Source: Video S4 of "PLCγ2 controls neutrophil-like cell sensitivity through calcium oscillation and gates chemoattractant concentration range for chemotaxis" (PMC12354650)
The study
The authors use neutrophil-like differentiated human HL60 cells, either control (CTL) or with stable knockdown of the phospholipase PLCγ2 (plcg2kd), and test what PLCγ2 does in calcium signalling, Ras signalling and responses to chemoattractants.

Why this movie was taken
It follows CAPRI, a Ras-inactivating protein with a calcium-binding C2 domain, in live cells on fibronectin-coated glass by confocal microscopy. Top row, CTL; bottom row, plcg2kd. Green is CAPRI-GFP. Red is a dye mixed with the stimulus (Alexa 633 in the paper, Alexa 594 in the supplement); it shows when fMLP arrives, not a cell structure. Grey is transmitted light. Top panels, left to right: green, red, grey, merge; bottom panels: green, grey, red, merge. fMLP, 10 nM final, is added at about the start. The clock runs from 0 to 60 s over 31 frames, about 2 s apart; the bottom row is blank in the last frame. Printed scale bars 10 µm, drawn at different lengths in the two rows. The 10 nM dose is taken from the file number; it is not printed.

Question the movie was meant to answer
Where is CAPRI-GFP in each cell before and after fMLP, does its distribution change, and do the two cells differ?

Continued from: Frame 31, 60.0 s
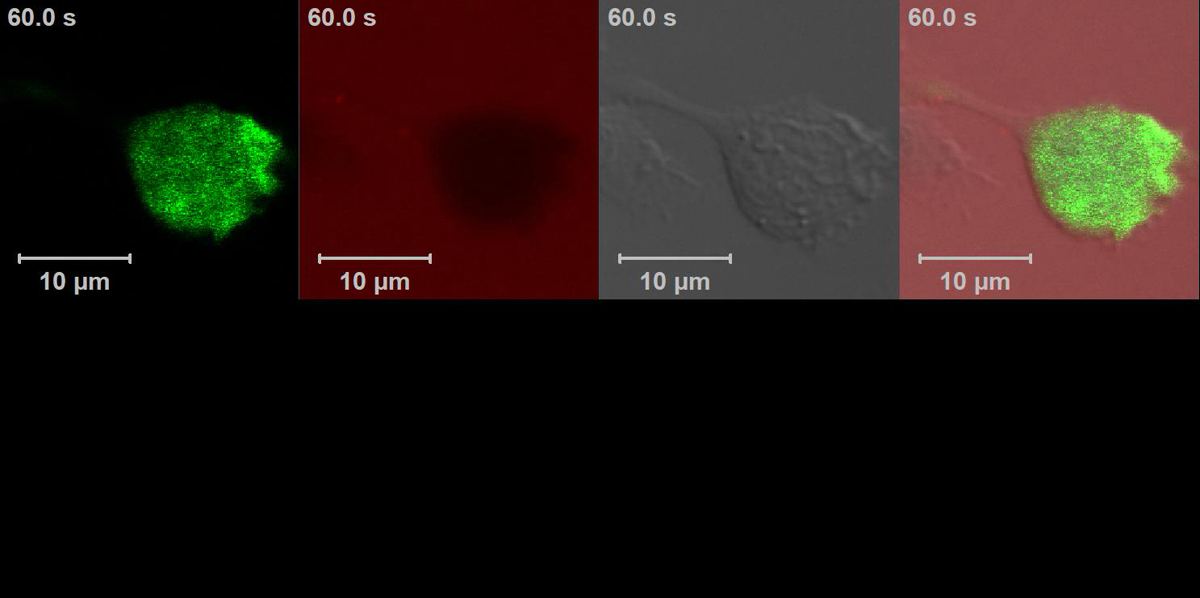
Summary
FMLP receptors activate Ras and phospholipase C. In other work, calcium released through IP3 brings the RasGAP CAPRI to the plasma membrane, where it turns Ras off. Before stimulation, CAPRI was mainly cytoplasmic in both cells. Tracer reached the plcg2kd cell at 2 s and the CTL cell at 4 s. CTL edge patches began to brighten before its tracer arrived, then joined into a CAPRI band along the broad side opposite the tail, sharpest at about 8 s. The band broadened by 12 s, broke into patches by 20 s and was largely dispersed by 28 s. Later patches, rear at about 36-44 s and front at about 50-60 s, accompanied rear contraction and then a 1 µm front advance, and may partly reflect cytoplasmic thickness.

The plcg2kd cell filled the notch between its lobes by 12 s and kept ruffling, then shrank from about 36 s. It probably sensed fMLP, although added fluid could also have disturbed it. Its CAPRI shifted modestly from centre to a broad outer zone by 12 s, as thin margins filled, but formed no thin band around its probably horseshoe-shaped nucleus through 52 s. Calcium and Ras were not measured in this movie.

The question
The movie answers partly. CAPRI starts mainly in the cytoplasm of both cells. In CTL it moves to one side of the periphery within 2-4 s of dye arrival, seen best at about 8 s and still visible at 12 s, then disperses by 28 s. The plcg2kd cell changes shape and brightens broadly near its edge, but shows no comparable band at 12, 28 or 52 s; slight brightening along parts of its margin at 52 s is not a clear rim. The difference fits PLCγ2-dependent recruitment. It need not mean absent calcium: in the same study's 10 nM calcium movie, Fluo-4 rises severalfold in most cells of both types. One cell of each type, with different shapes and no membrane or volume marker, cannot establish it, and the blank knockdown panels from 54 s say nothing.

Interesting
The CTL cell recruits CAPRI to one side although dye surrounds it, and that side was brightening before dye arrived. Existing polarity may position CAPRI once calcium rises. Front PIP3 or Rac1/F-actin are better candidates than active Ras, which CAPRI does not need for membrane recruitment [PMC9630474]. I am moderately sure of the asymmetry, less of its cause. Image calcium, a PIP3 reporter and a membrane marker together, in polarised and rounded cells.

The CTL tail loses CAPRI signal while persisting in transmitted light. Its dye shadow fades in parallel, so the tail probably thins or leaves focus, though CAPRI or cytoplasm may also drain forward. The dimming is clear, the cause uncertain. Compare CAPRI with inert cytosolic fluorescent protein in z-stacks, with and without myosin inhibition.

Tracer around CTL is steady until about 22 s, then falls to about half by 50 s. The first CAPRI band had already broken up, so its release is not explained by falling fMLP, but the later patches arose as tracer fell. The plcg2kd tracer is saturated and shows not even a cell shadow, so its constancy says nothing about dose. I am sure of the order, less of whether the fall is dilution or focus. Repeat both cell types under constant perfusion with tracer kept in range.

